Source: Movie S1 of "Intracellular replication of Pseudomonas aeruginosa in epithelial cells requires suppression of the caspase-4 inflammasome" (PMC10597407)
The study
The authors infect cultured human epithelial cells with P. aeruginosa that differ in their type three secretion system (T3SS), and follow bacteria inside the cells and the fate of those cells.

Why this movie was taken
It compares three strains in human corneal epithelial cells (hTCEpi). Labelled panels, left to right: wild-type PAO1; PAO1ΔexoSTY (lacks the known T3SS effectors ExoS, ExoT and ExoY); PAO1ΔexsA (lacks the entire T3SS). Infection lasted 3 h at MOI 10, then amikacin was added to kill extracellular bacteria. Blue: Hoechst, all host nuclei. Red/pink: propidium iodide, nuclei of cells with permeabilised membranes; it can also stain bacteria. Green: bacterial GFP, from a T3SS reporter in the first two panels (T3SS-off bacteria are not seen) and arabinose-induced from about 3.5 h in the third. Grey: apparently transmitted light. 40X objective, imaged hourly from 4 to 20 h post-infection. No clock or scale bar is visible in the frames supplied.

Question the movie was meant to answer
Where do green bacteria appear in the cells, how do they change over time, and do host cells become propidium iodide-positive, and when, with each strain?

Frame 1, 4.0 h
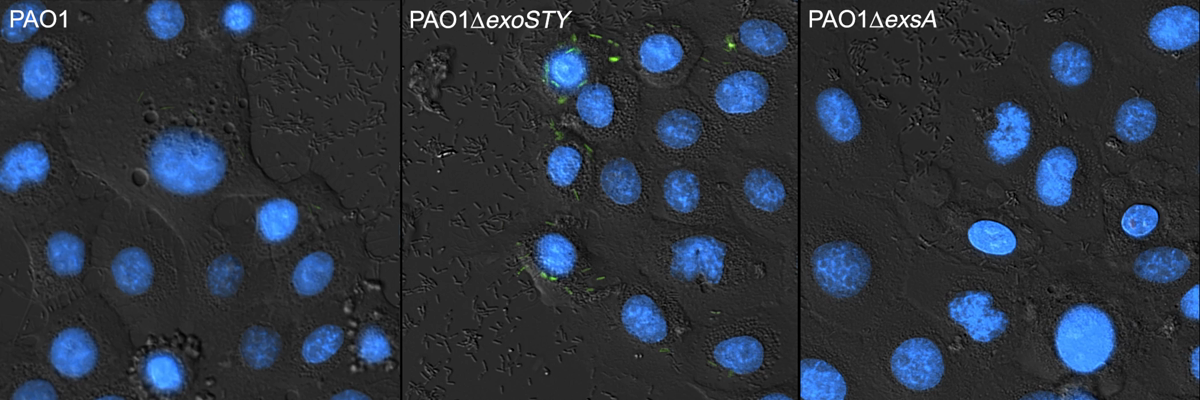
These corneal epithelial cells form a flat sheet that normally keeps bacteria out, but P. aeruginosa can enter them. Its T3SS is a needle and translocon that pierces host membranes and delivers ExoS, ExoT and ExoY. In other work, ExoS helps bacteria escape vacuoles, spread in the cytosol and induce membrane blebs, and delays host lysis [PMC8853526]. ΔexoSTY keeps the needle without these effectors, while ΔexsA lacks the transcriptional activator and so the whole apparatus. The comparison asks which parts determine where bacteria live and whether the host cell dies.

An hour after amikacin was added, host membranes still exclude propidium iodide: every visible nucleus carries Hoechst alone, so no lysis is evident with any strain. ΔexoSTY bacteria have already switched on the T3SS reporter in a few cells, mostly along the free edge of the sheet, where GFP-positive rods cluster around nuclei and are probably intracellular. The many unlabelled rods on bare substrate are T3SS-off, dead, or both. Wild-type bacteria are only starting: a few very faint rods have lit up near the nucleus of one large edge cell. A few other hosts there carry rounded bubbles at their margins, possibly effector-driven blebs, though ordinary stress could produce them. ΔexsA rods lie on or among the cells without GFP; arabinose induction began only about half an hour ago, so its absence does not mean that no bacteria are inside.

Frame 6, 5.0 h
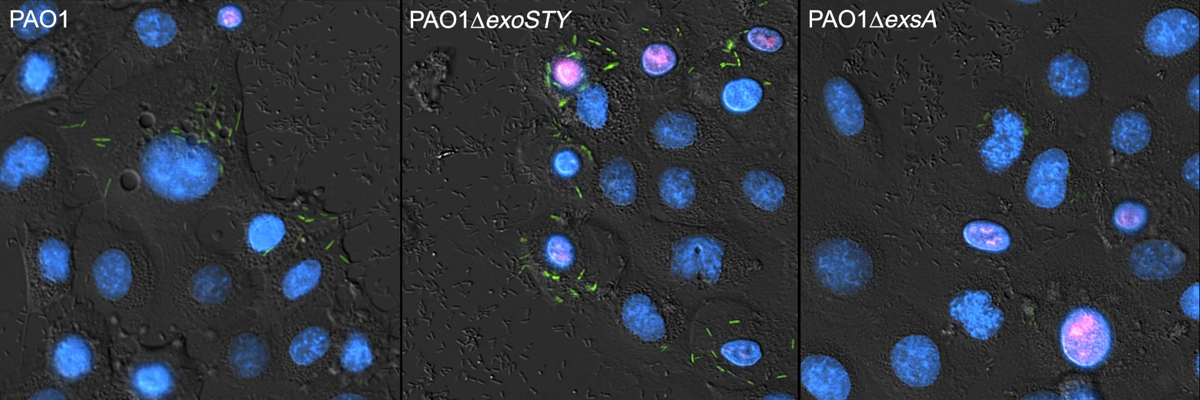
Host membranes have begun to fail with all three strains, but the link to visible bacteria differs. Wild-type bacteria have switched on the T3SS in larger numbers: GFP-positive rods lie spaced through the cytoplasm of cells at the sheet edge, consistent with ExoS-aided vacuole escape, and those cells still exclude propidium iodide. The one PI-positive nucleus there is small and has no clear bacterial cluster.

ΔexoSTY bacteria have multiplied or switched on in more cells, and four nuclei, mostly beside GFP-positive rods, now take up PI. The needle and translocon probably suffice to provoke lysis, perhaps through inflammasome signalling, when effectors are absent. Yet one rod-filled cell remains PI-negative.

ΔexsA GFP is just appearing, in small perinuclear clusters that suggest vacuoles. Its three PI-positive nuclei show no obvious GFP; they were already brightly Hoechst-stained at 4 h, so these cells may have been failing beforehand. Death is therefore not strictly T3SS-dependent here.

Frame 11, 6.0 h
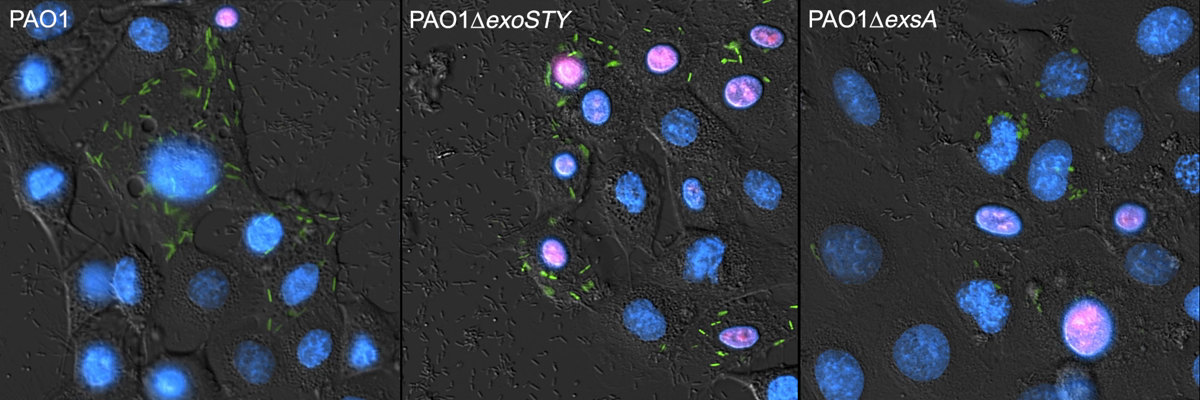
Wild-type bacteria are now filling a living host cell. In the large edge cell, GFP-positive rods have increased and reach both sides of the nucleus, singly and in small tangles, yet it still excludes PI. Replication and spread through the cytosol probably explain this, although hourly frames cannot exclude more bacteria switching on the reporter. Neighbours without visible GFP have pulled in, bringing two nuclei together and leaving thin fibres, so they are still contractile or are being dragged.

ΔexoSTY hosts lyse fastest in this hour: five more nuclei take up PI, three of them weakly, making nine, including the rod-filled cell that excluded it at 5 h. Three of the five were already compact or Hoechst-bright, so condensation can precede membrane failure. The other two looked normal at 5 h and shrank as PI entered, one to about 60% of its area, so in them collapse and permeabilisation fall within the same hour. Rods increase little around the dead cells; in other work, early lysis ends the intracellular niche of this mutant by admitting amikacin [PMC8853526].

ΔexsA GFP has strengthened in tight clusters against several nuclei, supporting vacuolar confinement. These hosts remain PI-negative, and no further cells have died.

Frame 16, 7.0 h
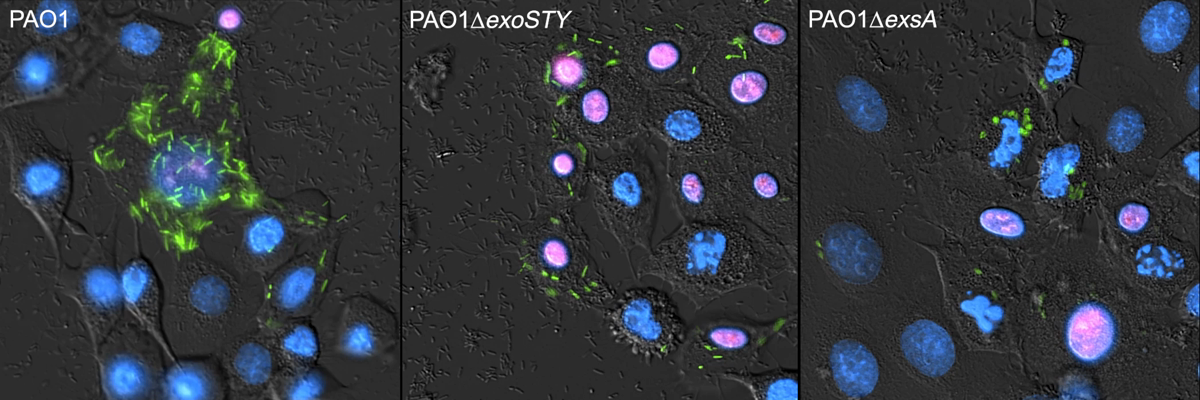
Wild-type bacteria have packed the large edge cell in an hour, and its membrane is only now failing. GFP-bright area in this field rises about sixfold, as dense tangles of rods extend from the cell's tip to beyond its nucleus. So steep a rise probably combines replication with rods newly lighting up or brightening. PI appears in faint patches over the nucleus and Hoechst dims, probably as PI displaces or quenches it. This host thus stayed intact through most of the expansion. Its neighbours hold few rods and exclude PI.

ΔexoSTY lysis is slowing, with one more nucleus taking up PI to make ten; it shrank by about half in the same hour. The three that stained weakly at 6 h now stain strongly, while GFP-positive rods hold steady or thin out. Among the PI-negative cells, nuclei have condensed into lobes, and one of these cells has a bubbling margin.

ΔexsA PI-positive nuclei stay at three, but PI now understates injury. Nuclei beside brighter, rounded GFP clusters have shrunk and become lobed, and one without obvious GFP has broken into fragments. Chromatin collapse behind an intact membrane resembles apoptosis, whether driven by bacteria or by culture stress.

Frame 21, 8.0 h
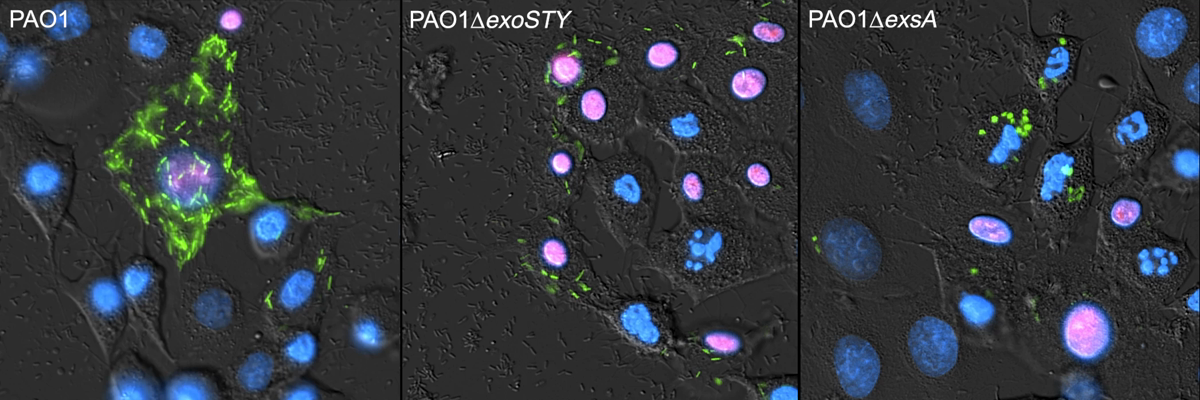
The wild-type-filled host is losing its barrier slowly: PI has spread from patches across much of the nucleus but remains weaker than in lysed ΔexoSTY cells, suggesting a gradual leak. GFP-positive rods still pack the cytoplasm, now tracing its tapering corners. Any amikacin entering has not visibly cleared them, though stable GFP can outlast bacterial viability. Most neighbours hold few or no visible rods and all exclude PI, but the closest has rounded up.

ΔexoSTY lysis has paused at ten PI-positive nuclei, with sparse rods largely unchanged. Chromatin in the surviving cells instead collapses further, into a crescent in one and separate balls in another, while the bubbling margin has subsided. These cells show little obvious GFP, so apoptosis-like death probably accompanies rapid lysis.

ΔexsA GFP remains in round perinuclear bodies, consistent with vacuoles. PI-positive nuclei stay at three, but another nucleus without obvious GFP has condensed and split. Nuclear collapse therefore needs neither a T3SS nor visible bacteria; dim bacteria or culture stress could contribute.

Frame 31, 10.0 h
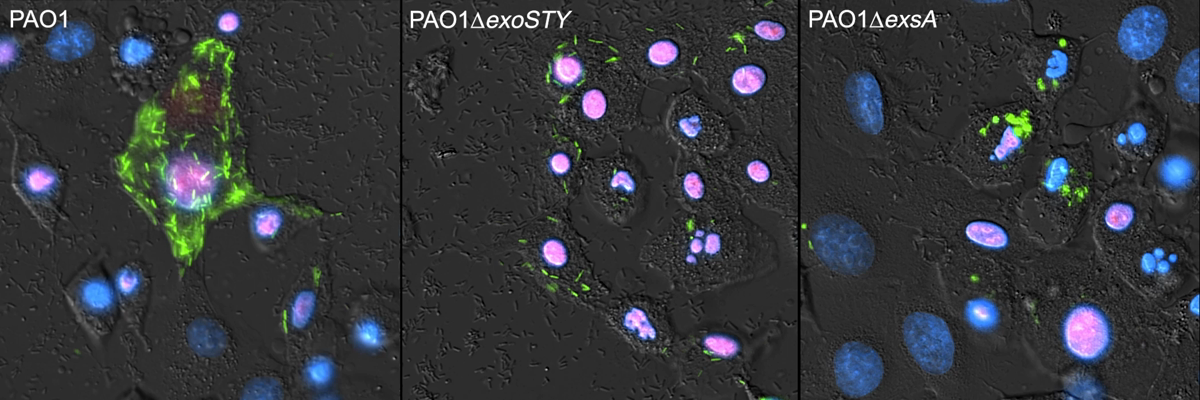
Membrane failure is now spreading beyond the bacteria-packed wild-type host. Two neighbours and a cell at the edge of view took up PI by 9 h, and one of the paired cells and a cell with only a few GFP-positive rods followed by 10 h, making seven. Another cell has condensed and blebbed. These deaths do not track visible rods, so T3SS-off bacteria, earlier effector injury or factors from dying cells could contribute. The packed host still holds its GFP, but the area it fills has not grown since 8 h, so expansion stopped about when its membrane began to fail, as amikacin entry would predict. Reddish haze in its cytoplasm may be PI on bacteria or RNA.

In ΔexoSTY, all four collapsed nuclei became PI-positive between 9 and 10 h, making fourteen. This resembles secondary necrosis after apoptosis-like collapse. Faint GFP now lies beside two of them, so these cells probably carry bacteria too.

ΔexsA GFP clusters have grown and partly merged, suggesting replication within enlarging vacuoles. The most heavily loaded host and one compact nucleus with a small GFP body nearby now take up PI, making five, while several fragmented nuclei still exclude it.

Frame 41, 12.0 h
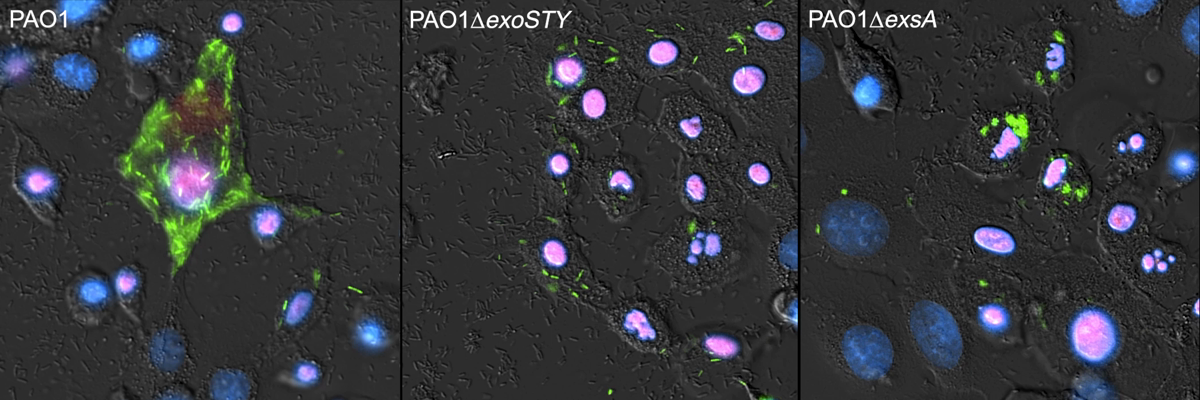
Membranes are now failing in ΔexsA hosts whose nuclei had already collapsed. The second GFP-loaded host and the multiply fragmented nucleus take up PI by 11 h; the split nucleus and a cell cut by the edge of view follow by 12 h, and the lobed nucleus between its GFP clusters stains more weakly, making ten. Delays of roughly four hours after fragmentation resemble secondary necrosis after apoptosis-like death. As the second host became permeable, its rounded clear compartment disappeared and the cell shrank, but its bacteria stayed clustered, so permeabilisation did not release them through the cell. ΔexsA GFP reaches its greatest extent at 11 h, as these hosts open. Large, pale nuclei nearby still exclude PI.

Among wild-type cells, one more host lyses, making eight. The packed host's GFP remains near its 8 h plateau and looks a little more diffuse, which may only be slight defocus.

ΔexoSTY stays at fourteen, with rods almost fixed in place around dead hosts, supporting a terminated niche. In the cell whose nucleus broke into separate balls, PI is already fading, perhaps as its DNA degrades, so the count is of cells that have ever become permeable. Two further cells have come into view at the far side, one with a large PI-negative nucleus; whether they are moving into the dead area cannot yet be told.

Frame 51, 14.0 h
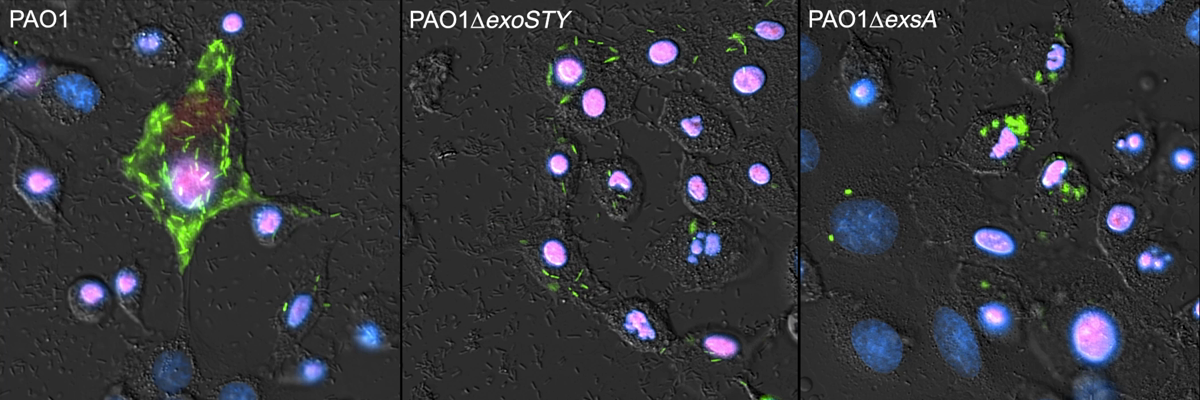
Host membranes keep failing among the wild-type and ΔexsA cells, while no strain's bacteria are expanding overall. Near wild-type bacteria, the second of the paired cells takes up PI by 13 h, and the condensed cell above shrinks, loses its bubble and stains weakly, making ten. Neither shows obvious GFP, so dying neighbours, T3SS-off bacteria or culture stress remain possible causes. A nearby large-nucleus cell has drawn in over recent hours and is now rounded and granular, yet still excludes PI. In the packed host, the same rods stay over the nucleus hour after hour and are sharply resolved, suggesting arrested bacteria in a dead, stiffened cell.

Two more ΔexsA hosts without obvious GFP become permeable by 14 h, one only faintly, making twelve. Established GFP clusters do not scatter, and total GFP-bright area has slipped by roughly an eighth since 12 h, as expected if bacteria in permeable hosts have stopped growing. Large, pale nuclei still exclude PI.

ΔexoSTY remains at fourteen, with the ball-shaped nucleus fading further. The cells at its far side have largely withdrawn from view, so they are not steadily repopulating the dead area.

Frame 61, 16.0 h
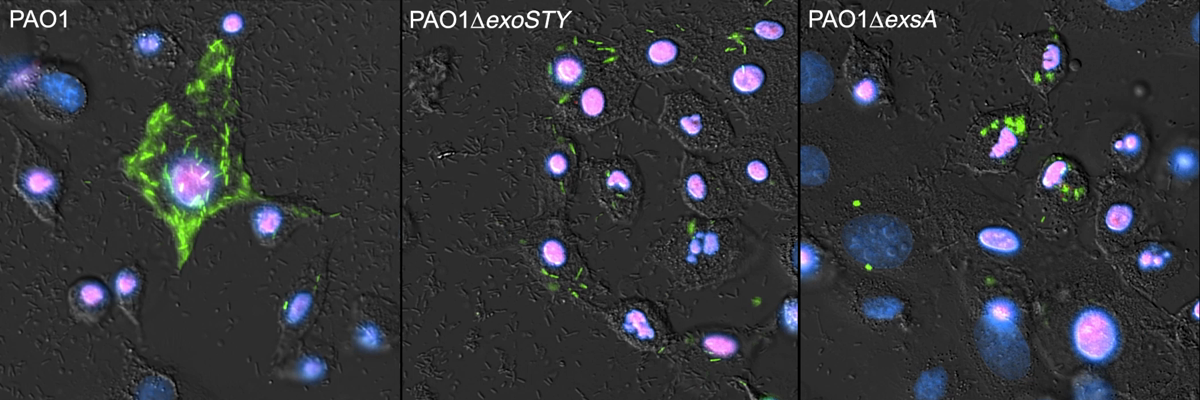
A ΔexsA-exposed host cell has divided, showing that some cells in this culture remain healthy enough to complete mitosis. Its large, pale nucleus condensed into separate chromatin threads by 15 h, as in prophase, and by 16 h two smaller PI-negative nuclei, probably the daughters, lie on either side of where it had been. The dividing cell shows no obvious GFP. Its neighbour carries two compact GFP-positive bodies close to a PI-negative nucleus. Similar bodies have been beside this nucleus since 6 h, and their GFP signal has risen by roughly a third to two-thirds since 12 h, so its bacteria are probably growing slowly or still making GFP while the host stays intact. Visible bacteria therefore need not mean imminent lysis. The weakly stained upper host now takes up PI strongly, and another PI-positive cell has shifted into view at the margin.

The packed wild-type host is starting to come apart: between 15 and 16 h the reddish cytoplasmic haze vanishes and nuclear PI weakens, while the rods within the haze stay in place. PI-stained host material such as RNA was probably lost, rather than bacteria. The fibre to its living neighbour has gone as that cell withdraws.

ΔexoSTY rods stay fixed. A cell reappears at the far side, and its mottled nucleus, nearly free of PI at 15 h, now appears weakly PI-positive, which would make fifteen.

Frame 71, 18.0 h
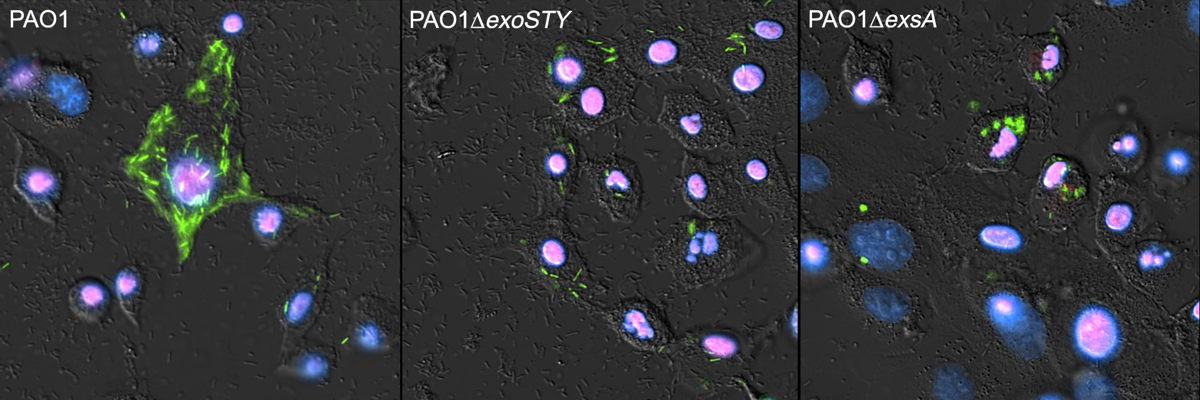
The ΔexsA-exposed cells that survive are still carrying out normal cell biology. The presumed daughter lying fully in view has enlarged by about a fifth since 16 h, and both daughters have paled, as chromatin decondenses after mitosis, which strengthens the division reading. Their neighbour still excludes PI, and its two GFP-positive bodies stay compact and keep close to its nucleus as it shifts. Their signal has risen by about 15% in two hours, which fits slow replication or continued GFP synthesis in perinuclear vacuoles. In other work this mutant stays in vacuoles and persists there [PMC9765609].

In permeable ΔexsA hosts, by contrast, GFP clusters thin slightly and reddish specks appear among them, most clearly by 18 h. PI is probably entering bacteria whose own envelopes are failing, perhaps under amikacin, though host debris could also stain.

The packed wild-type host's GFP-bright area falls by about a tenth. Isolated GFP-positive rods again turn up on bare substrate; these may be detached from dead cells, or newly reporter-positive, and hourly frames cannot show whether they live. No other host nucleus clearly becomes newly PI-positive with any strain. The weak PI signal in the far-side ΔexoSTY cell persists, keeping the probable count at fifteen, and rods there stay fixed.

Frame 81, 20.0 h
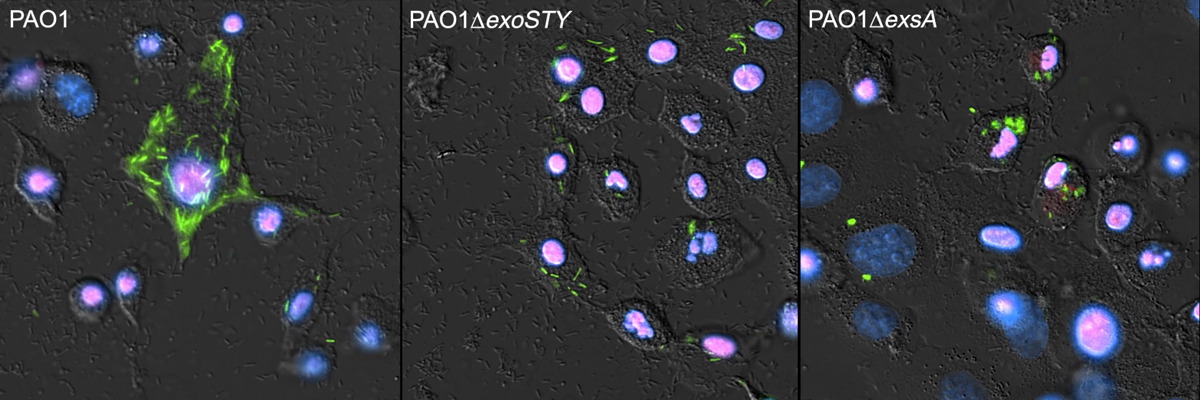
Surviving ΔexsA-exposed cells keep moving with their bacteria confined. Two GFP-positive bodies follow their host's shifting PI-negative nucleus, changing position around it without scattering, and their GFP signal has roughly doubled since 12 h. This is what slowly filling vacuoles carried in living cytoplasm would do, though continued GFP synthesis could also raise the signal and the vacuole membrane itself is not visible. Another such body comes into view beside an intact neighbouring nucleus, so tolerated bacteria are not unique to one cell.

Near the wild-type bacteria, the rounded, granular large-nucleus cell still excludes PI at 20 h, so it has stayed contracted but intact for about six hours. The packed dead host keeps thinning, its field's GFP-bright area now about 40% below the 8 h plateau, as dead bacteria lose GFP or wash out. Isolated rods on bare substrate come and go between hours, so they were mostly drifting or swimming rather than a growing population.

ΔexoSTY rods stay fixed. PI in the far-side cell has strengthened since 16 h, supporting fifteen cells that have become permeable.

Overall, wild-type bacteria spread before lysis, ΔexoSTY hosts lysed early, and ΔexsA bacteria stayed clustered, but each pattern rests on one field.

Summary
P. aeruginosa enters corneal epithelial cells, and its T3SS appears to shape where it then lives and how its host dies. At 4 h every host here excluded PI. Wild-type bacteria lay scattered through the cytoplasm of one edge cell at 5 h and packed it by 7 h, when its nucleus began to take up PI; their expansion stopped by about 8 h. Membrane failure then spread to neighbours, most of them by 10 h.

ΔexoSTY bacteria, with a needle but without the known effectors, stayed sparse while hosts lysed early: four by 5 h, nine by 6 h, ten by 7 h and fourteen by 10 h. Their rods then hardly changed, probably because lysis let amikacin in. In other work on these cells, median death came at 5.2 h with ΔexoSTY and 9.5 h with wild type [PMC8853526].

ΔexsA bacteria formed tight perinuclear clusters from 5 h, probably in vacuoles, which grew until about 11 h. Several hosts showed collapsed chromatin hours before PI entry, and twelve were PI-positive by 14 h. Other cells stayed intact to 20 h, some with confined bacteria, and one apparently divided.

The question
This movie answers it partly. Wild-type GFP-positive rods spread through a living cell's cytoplasm (5 to 7 h); that host became PI-positive from 7 h and neighbours mostly by 10 h. ΔexoSTY rods stayed few, and most hosts became PI-positive at 5 to 7 h, the rest by 10 h, plus probably one late cell. ΔexsA bacteria stayed clustered; three cells with little or no visible GFP were PI-positive at 5 h, loaded hosts from 10 h, and some never. The contrast is clearest at 7 and 10 h.

It rests on one field per strain and one packed wild-type cell, without uninfected controls or vacuole markers. The reporters differ, and T3SS-off bacteria are invisible.

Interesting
1. Chromatin collapsed or fragmented hours before PI entry in some ΔexoSTY and ΔexsA hosts (7 to 12 h), while other ΔexoSTY nuclei shrank and admitted PI within one hour. This could be apoptosis followed by secondary necrosis, alongside faster lysis. In the companion movie, CASP4-knockout cells at 7 h hold far more ΔexoSTY bacteria, with far fewer PI-positive nuclei, than unmodified cells, so caspase-4 probably drives the fast route. I am confident of the sequence, less of the mechanism. Caspase-3/7 reporters, caspase-1 inhibition and uninfected controls would test it.

2. Wild-type neighbours with few or no visible rods died after the packed host began leaking. Hidden T3SS-off bacteria, earlier effector injection or released toxic factors could explain this; culture stress is also possible. Confidence in a link is low. Constitutive bacterial fluorescence and an effector-translocation reporter would help.

3. Compact ΔexsA bodies persisted in one PI-negative cell from 6 to 20 h, beside a cell that apparently divided, and their GFP signal roughly doubled after 12 h while GFP in permeable hosts declined. Slow replication in vacuoles or continued GFP synthesis could explain this; in other work vacuolar ΔexsA bacteria persist and can contribute to host death [PMC9765609]. I am confident that the bodies persist and brighten, less that the bacteria divide. LAMP1 imaging, a growth-dilution reporter and regrowth after host lysis would distinguish these.

